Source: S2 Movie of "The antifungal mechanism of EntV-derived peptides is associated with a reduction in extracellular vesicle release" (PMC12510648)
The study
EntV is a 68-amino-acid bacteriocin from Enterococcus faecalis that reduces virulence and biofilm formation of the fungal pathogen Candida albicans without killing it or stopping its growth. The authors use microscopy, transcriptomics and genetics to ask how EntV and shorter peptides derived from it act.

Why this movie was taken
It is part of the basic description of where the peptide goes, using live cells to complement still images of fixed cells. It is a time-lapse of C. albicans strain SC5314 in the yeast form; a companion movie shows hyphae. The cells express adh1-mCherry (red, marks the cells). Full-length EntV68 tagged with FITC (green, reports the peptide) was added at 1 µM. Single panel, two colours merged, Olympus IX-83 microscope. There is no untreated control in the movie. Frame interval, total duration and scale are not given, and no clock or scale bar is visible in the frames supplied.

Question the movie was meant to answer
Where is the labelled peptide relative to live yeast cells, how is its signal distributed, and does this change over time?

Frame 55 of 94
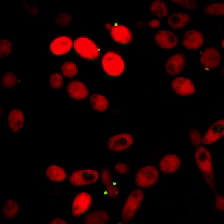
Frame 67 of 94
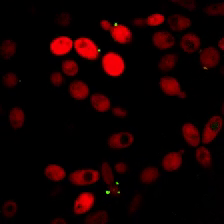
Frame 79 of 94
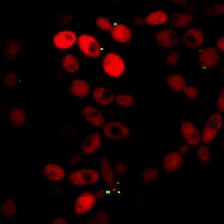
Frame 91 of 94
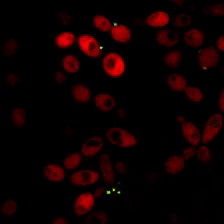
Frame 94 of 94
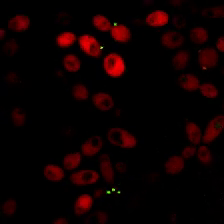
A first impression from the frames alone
The most heavily loaded cell keeps gaining visible deposits while most cells stay bare. This cell begins with two spots. A third becomes strong by frames 62-67, a weak one over the cytosol appears around frames 67-72, and the leftmost broadens into a doublet. The other spotted cells keep their early pattern and most cells never show a spot. Rolling can exchange spots but less easily explains the rise in total visible deposits. A guess is cooperative binding, with bound peptide or altered wall seeding more, or one physiologically distinct cell acting as a sink.

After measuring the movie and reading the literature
Extra peptide spots probably reflect changing focal plane
One yeast cell seems to collect more and more antifungal-peptide spots, but its body fades out of the picture as they appear, one of its first spots vanishes and much of the 'gain' restores an earlier brightness, so it most likely moved through a thin optical slice, although a small real gain cannot be excluded.

What cannot be tested comes first. Whether this cell's total peptide rose needs a z-projected time-lapse, which the movie lacks, and everything below concerns one focal cell.

The first reader saw a dim yeast cell go from two EntV68 spots to several and suggested cooperative binding or a sink cell. New spots do become visible. The right-hand spot rises from frame 57 to about 1000 display units, and one over the cell rises from frame 73 to about 1200. But the top spot, one of the original two, fades from about 1600 to near nothing, so three spots remain. The left spot started at 2050-2250, fell when the cell was repositioned around frames 17-20, and regained that level by frame 59 as the cell moved again. The visible total ends about 25-30% above its start and is flat from about frame 73.

Meanwhile the cell itself leaves the picture. Its centre mCherry falls from 87 to 16 and its area from 156 to 2 pixels, while the field median falls from 88 to 63. Of 27 tracked cells, three fall to 15% or less of their frame-50 peak: this cell and two nearby cells without spots. Those two narrow as they dim, as cells leaving a thin slice should. The spots barely move in the image after frame 60. The inference, about 72% likely, is that the cell moved axially and polar deposits replaced an equatorial one in view.

Several measurements do not help this reading. The focal cell's own narrowing is modest and its half-peak area is unreliable. A neighbour dims to 0.30 without narrowing. In three other spotted cells, spot brightness has no consistent relation to host red; the upper cell's spot more than doubles while its host stays in view. That also counts against the reader's contrast: at least two of three other spotted cells change too. Genuine gain (about 14%) and a dying, leaking cell (about 8%) remain possible. No measurement bears on cooperativity.

In the hyphal movie, several puncta appear at once at frames 100-101, with cause unsettled. The paper says puncta appear and disappear on live cells and plots how few yeast carry several foci; Figs 2 and 3 are stills. The nearest opened precedent for a sink is LL37 in E. coli, followed in 383 cells.

The useful point is a caution for this movie: one cell's appearing and disappearing puncta cannot be read as binding until its movement in z is excluded.

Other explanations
1. Genuine gain of peptide on the cell (about 14%). For: C and D were not visible before, the total ends higher, and the upper cell's spot also brightens without its host leaving. Against: total flat from about frame 73, A lost, B mostly recovering. Cooperative or seeded binding is a narrower claim with no test possible: gain against prior load would need many cells, and n = 1 here.
2. The cell is dying or leaking mCherry, with altered wall binding (about 8%). For: modest narrowing of the focal cell, strong dimming. Against: A fades too, B's recovery, and 2 spotless neighbours fade likewise. Not excluded without brightfield.
3. Free aggregates landing (about 5%). For: bright free bodies cross the field, e.g. frame 69. Against: C and D brighten smoothly over about 20 frames at fixed xy, with no arrival seen.
4. Codec or display effect alone (about 1%). Some spot values repeat across frames (87 and 89), but this cannot create C or D.

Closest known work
PMC12510648 (source; passages and figures opened): same peptide, uneven puncta per cell, puncta that come and go. Left over: a per-cell time course, which here is one cell with an artefact as the likelier cause.

PMC6298785 (passages opened): nearest precedent for a sink cell. E. coli abruptly take up and retain dye-tagged LL37 after growth stops, sparing others (383 cells). Differs: bacterium, killing peptide, internal uptake.

PMC5333355 (one passage opened): live FITC-PuroA on single C. albicans cells. Differs: lethal, nuclear then membrane signal, not surface puncta.

Search abstracts only, not opened: PMC7074873 (P-113Tri largely at the C. albicans surface) and PMC5872323 (NaD1 enters by endocytosis). Nothing is left as securely new.

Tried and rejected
- Near-duplicate frames: none by whole-frame difference, although some spot values repeat.
- Field-wide bleaching as cause of the cell's fading: rejected, 1.4-fold against 5.5-fold.
- Rolling in the second half: not favoured, spots nearly fixed in xy.
- A general rule that spot brightness follows the host's red: tested in 3 other spotted cells, no consistent sign. It does not support extending the focal-plane reading to them.
- Half-peak area of the focal cell: unusable, spots interfere. A first version of that script failed.
- S1 brightfield sharpness: slow rise 8.6 to 11.3 and no unusual frame-difference step at 100-101, so it does not support a focus jump there.
- S3 Movie: not available.

